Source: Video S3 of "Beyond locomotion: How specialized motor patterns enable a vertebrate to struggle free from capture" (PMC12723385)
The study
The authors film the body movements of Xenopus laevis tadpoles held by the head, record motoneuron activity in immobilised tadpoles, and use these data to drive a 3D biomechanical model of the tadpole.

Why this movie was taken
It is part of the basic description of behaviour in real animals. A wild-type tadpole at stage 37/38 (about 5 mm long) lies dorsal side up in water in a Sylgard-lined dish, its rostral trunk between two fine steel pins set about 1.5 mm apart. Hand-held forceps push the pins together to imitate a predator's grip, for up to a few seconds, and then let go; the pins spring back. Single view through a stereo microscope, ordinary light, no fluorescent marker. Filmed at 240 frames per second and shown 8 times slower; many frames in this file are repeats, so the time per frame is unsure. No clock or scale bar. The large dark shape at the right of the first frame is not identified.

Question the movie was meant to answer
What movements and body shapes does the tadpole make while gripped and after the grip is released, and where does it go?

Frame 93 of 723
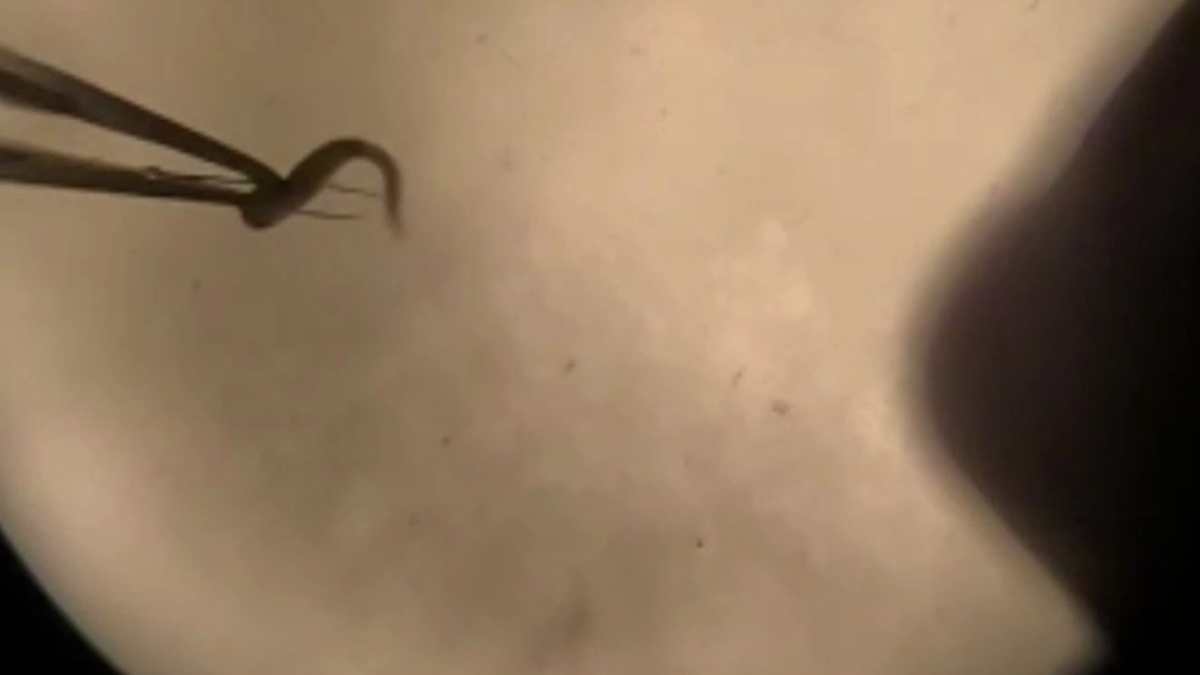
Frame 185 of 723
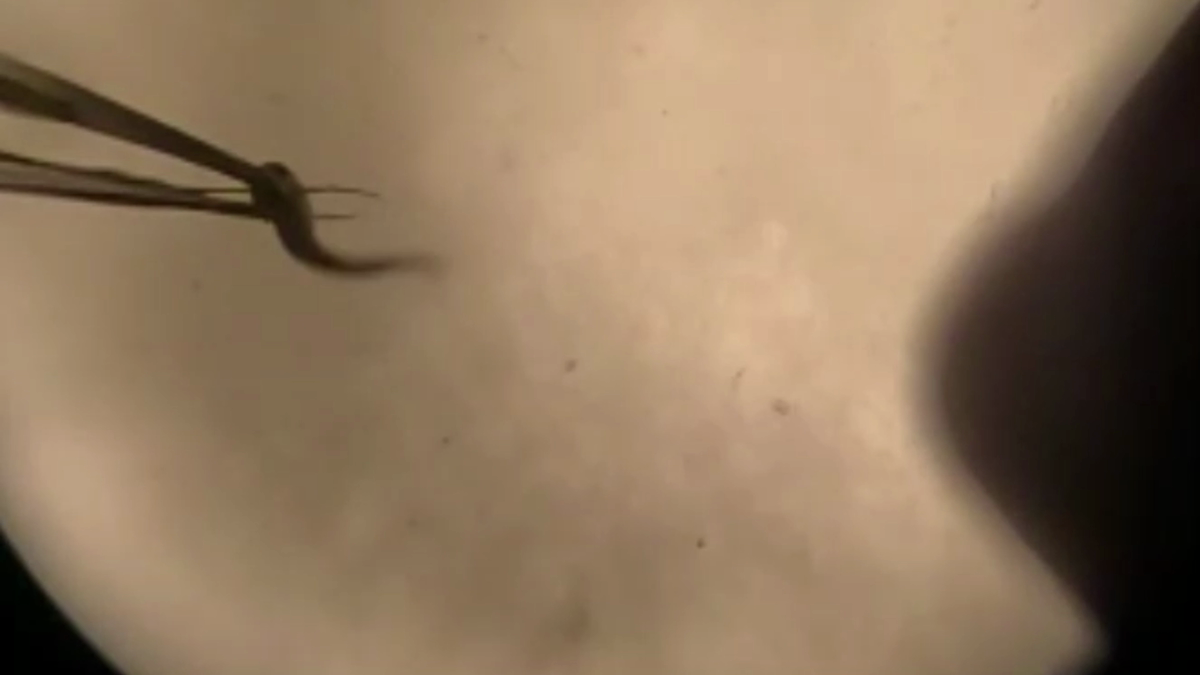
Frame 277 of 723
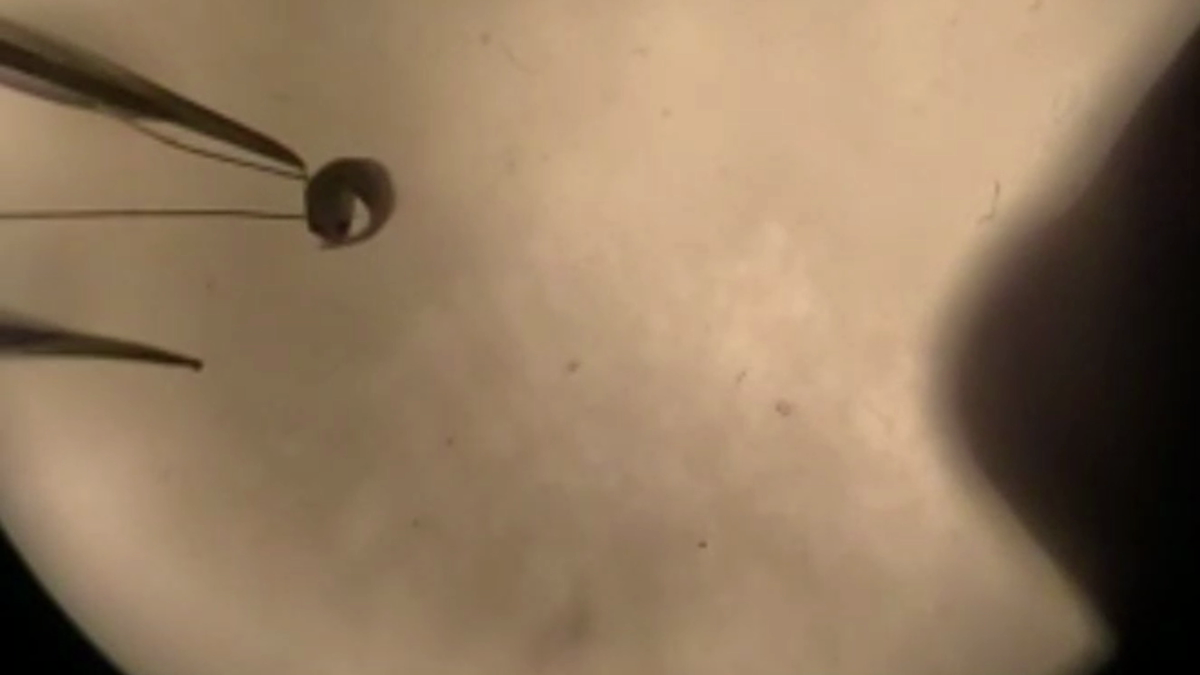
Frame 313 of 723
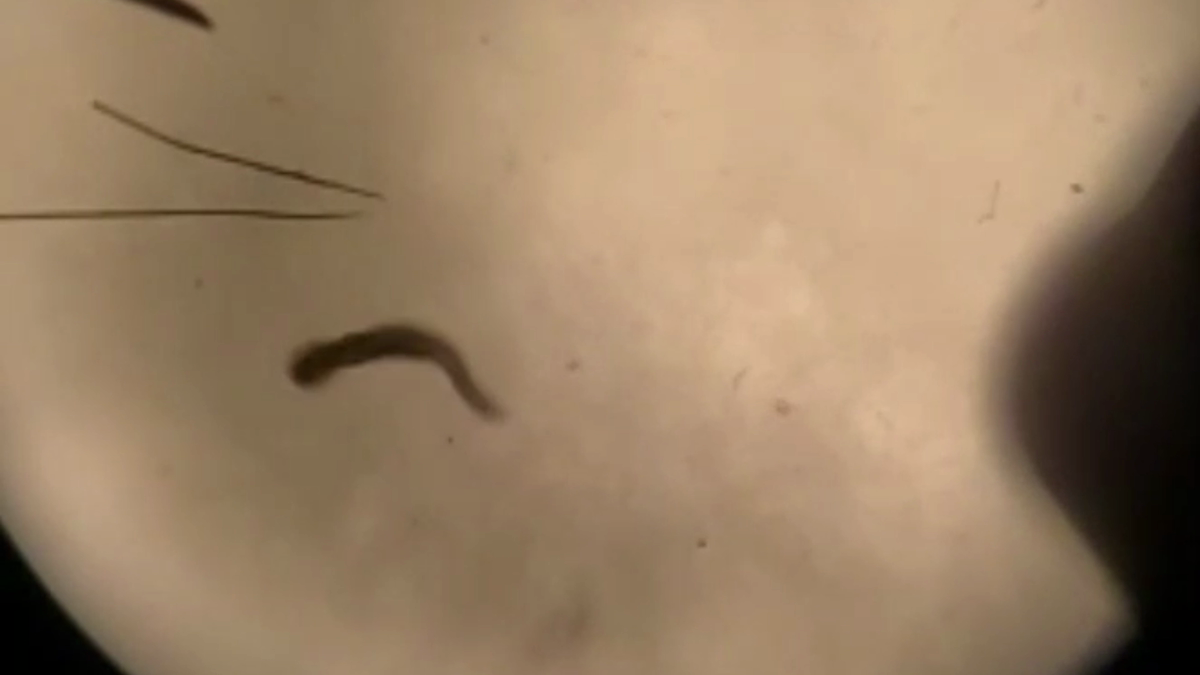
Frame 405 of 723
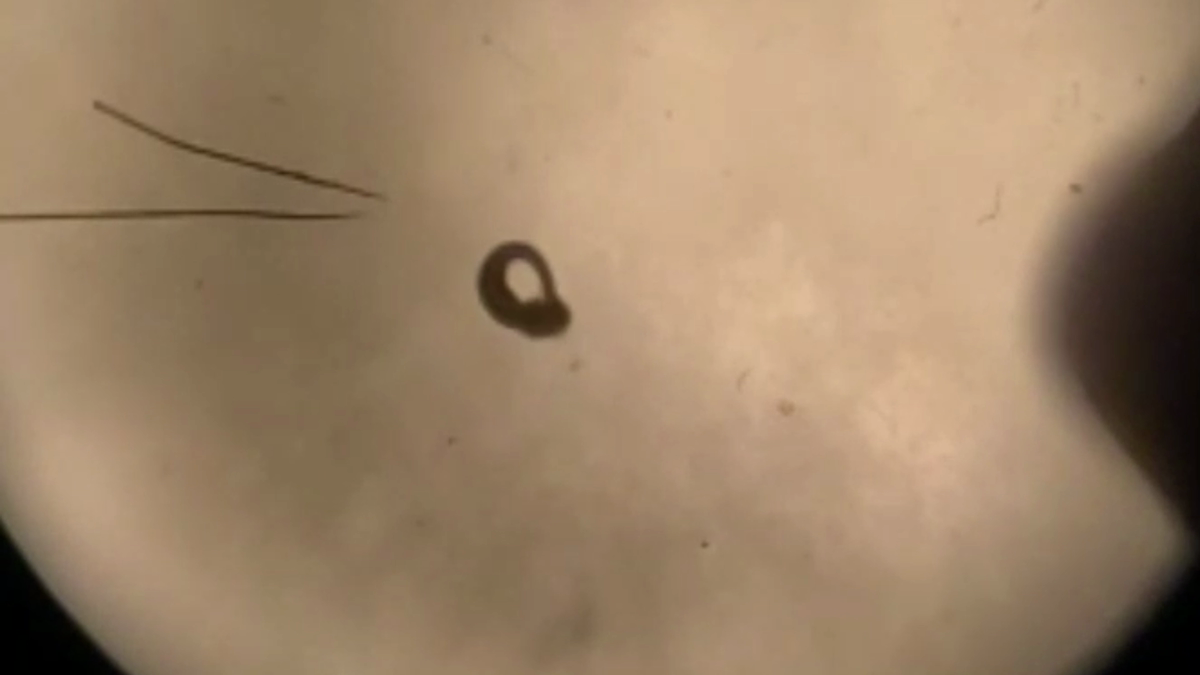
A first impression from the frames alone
Bending order reverses from tail-to-head in the grip to head-to-tail in free coils, while bends stay deep. Frames and notes: gripped bends start in the tail and tighten at the grip (for example 124, 93 and 166 at successive phases of the cycle). From about frame 409 the head end straightens or turns first and the tail carries the old curve (413, 454, 537). Established: deep slow bends normally go with tail-to-head struggling, and head-to-tail waves with shallow fast swimming. Inference: free coiling combines features of both, so wave direction and burst length may be controlled separately. Alternatively, the clamp and water loading may set the visible order.

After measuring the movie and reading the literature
Bend direction flips when tadpole is released
In one filmed tadpole, bends travelled from tail to head while it was held by the head, and after release its deep coils gradually came to travel from head to tail; the paper already measures this, apparently in this same clip, and its model suggests that body mechanics may cause part of the flip.

A tadpole held by the head struggles with slow bends. Once free it coils into near circles, then swims off. The first reader saw the order of bending reverse between these phases. In this one animal that is right.

The cause is untested here: no nerve or muscle activity was recorded in the clip.

In the grip, the tail led in 11 of 12 bend reversals, and a phase index (positive when the front leads) is -0.89. The distal tail does not follow this wave. After release the evidence is thinner, because closed rings and rolled bodies cannot be traced: the pooled index is +0.75, but 3 of 8 short runs are negative, including the two earliest. The three formal tests, all head-first, come from one stretch. By eye, the front turns first at frames 411-413, 503-507, 535-537 and 577-587. The switch is gradual, and mostly head-first from about frame 409. Swimming, where head-first order is expected, gives +1.00.

The source paper reports and plots this. Figure 1, probably from this clip, gives +37 mm/s for struggling, -223 for transitional coiling and -106 for swimming. Across seven animals coiling ran head-to-tail in five and the other way in two. The observation is therefore not new.

The reader inferred that wave direction and burst length may be controlled separately. Half is supported: in two immobilised tadpoles nerve bursts stayed long after stimulation while the head-tail delay shrank to near synchrony. But both still ran tail-to-head, so a reversed wave of long bursts is not shown.

Mechanics may bridge the gap. In the paper's model, tail-first swimming commands still make head-to-tail body waves. I measured its free model under tail-first struggling commands: the front led overall in 8 of 8 tracked runs with one window choice and 7 of 8 with another, at indices of +0.72 and +0.39, although some bends begin caudally. Under head-first commands the front led in 14 of 14 runs (+0.82 to +0.95), which resembles the late real coils more closely and keeps a true neural reversal open.

The most likely account combines both: release removes the drive for struggling, long bursts become nearly synchronous, and a free tapered body shows them as deep, mostly head-first coils. The only thread I did not find discussed in the passages read is the opposite sign of nerve and body waves during coiling, which rests on two and seven animals. Recording muscle activity in a moving, released tadpole would settle it.

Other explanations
1. The motor wave itself reverses to head-to-tail while bursts stay long (first reader's reading): about 0.25. For: mmc10 (free model, head-first long bursts) is head-first in 14 of 14 tracked runs, index +0.82 to +0.95, a closer match to late coils than mmc8. Against: both recorded transitional bursts kept the tail-to-head sign (2 of 2). What is supported is that burst length and head-tail delay dissociate; a reversed long-burst wave is not shown.
2. Mechanics alone with an unchanged struggling command: about 0.08. For: mmc8, Fig 5B. Against: in immobilised animals, without mechanics, the speed itself changes once stimulation stops (2 of 2).
3. Tracking, roll or repeated-frame artefact: about 0.02. The same index has opposite sign in grip and swimming, and the order is visible by eye.
4. Passive tail lag in the grip: accounts for the distal tail only; the paper reports a separate tailward wave from about 70% body length (16 of 25 videos).

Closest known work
Nearest opened: PMC12723385 (source): same finding, same experiment, with statistics over other animals. Nothing is left as new in the observation; only the nerve-versus-body sign mismatch in coiling is undiscussed in the passages read. PMC5494356 (opened, search passages only): struggling and swimming circuits in this tadpole; no post-release coil direction in what I read. PMC5669369 (not opened, abstract opening): model of behaviour choice. Green and Soffe, ref 28 (not opened, known through the source): categorised struggling, transitional and swimming motor activity, and described struggling bends from two-thirds body length.

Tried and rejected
Rings and rolled poses could not be traced and were left out; forceps, corner and dark-shape mis-segmentations (283-291, 337, 371, 395, 397, 425) were dropped. Lag correlation beyond 150 px in the grip jumped by most of a cycle and was not used for the main wave. The mmc8 lag profile was V-shaped (-6 at 25-35%, +6 at 45%, +42 at 85%), so the phase index was used, with its window dependence reported. mmc2 and mmc5 were viewed, not tracked; gripped versus free under one command was therefore not measured by me. My first draft called the free reversal cleaner than 5 of 8 runs allows.

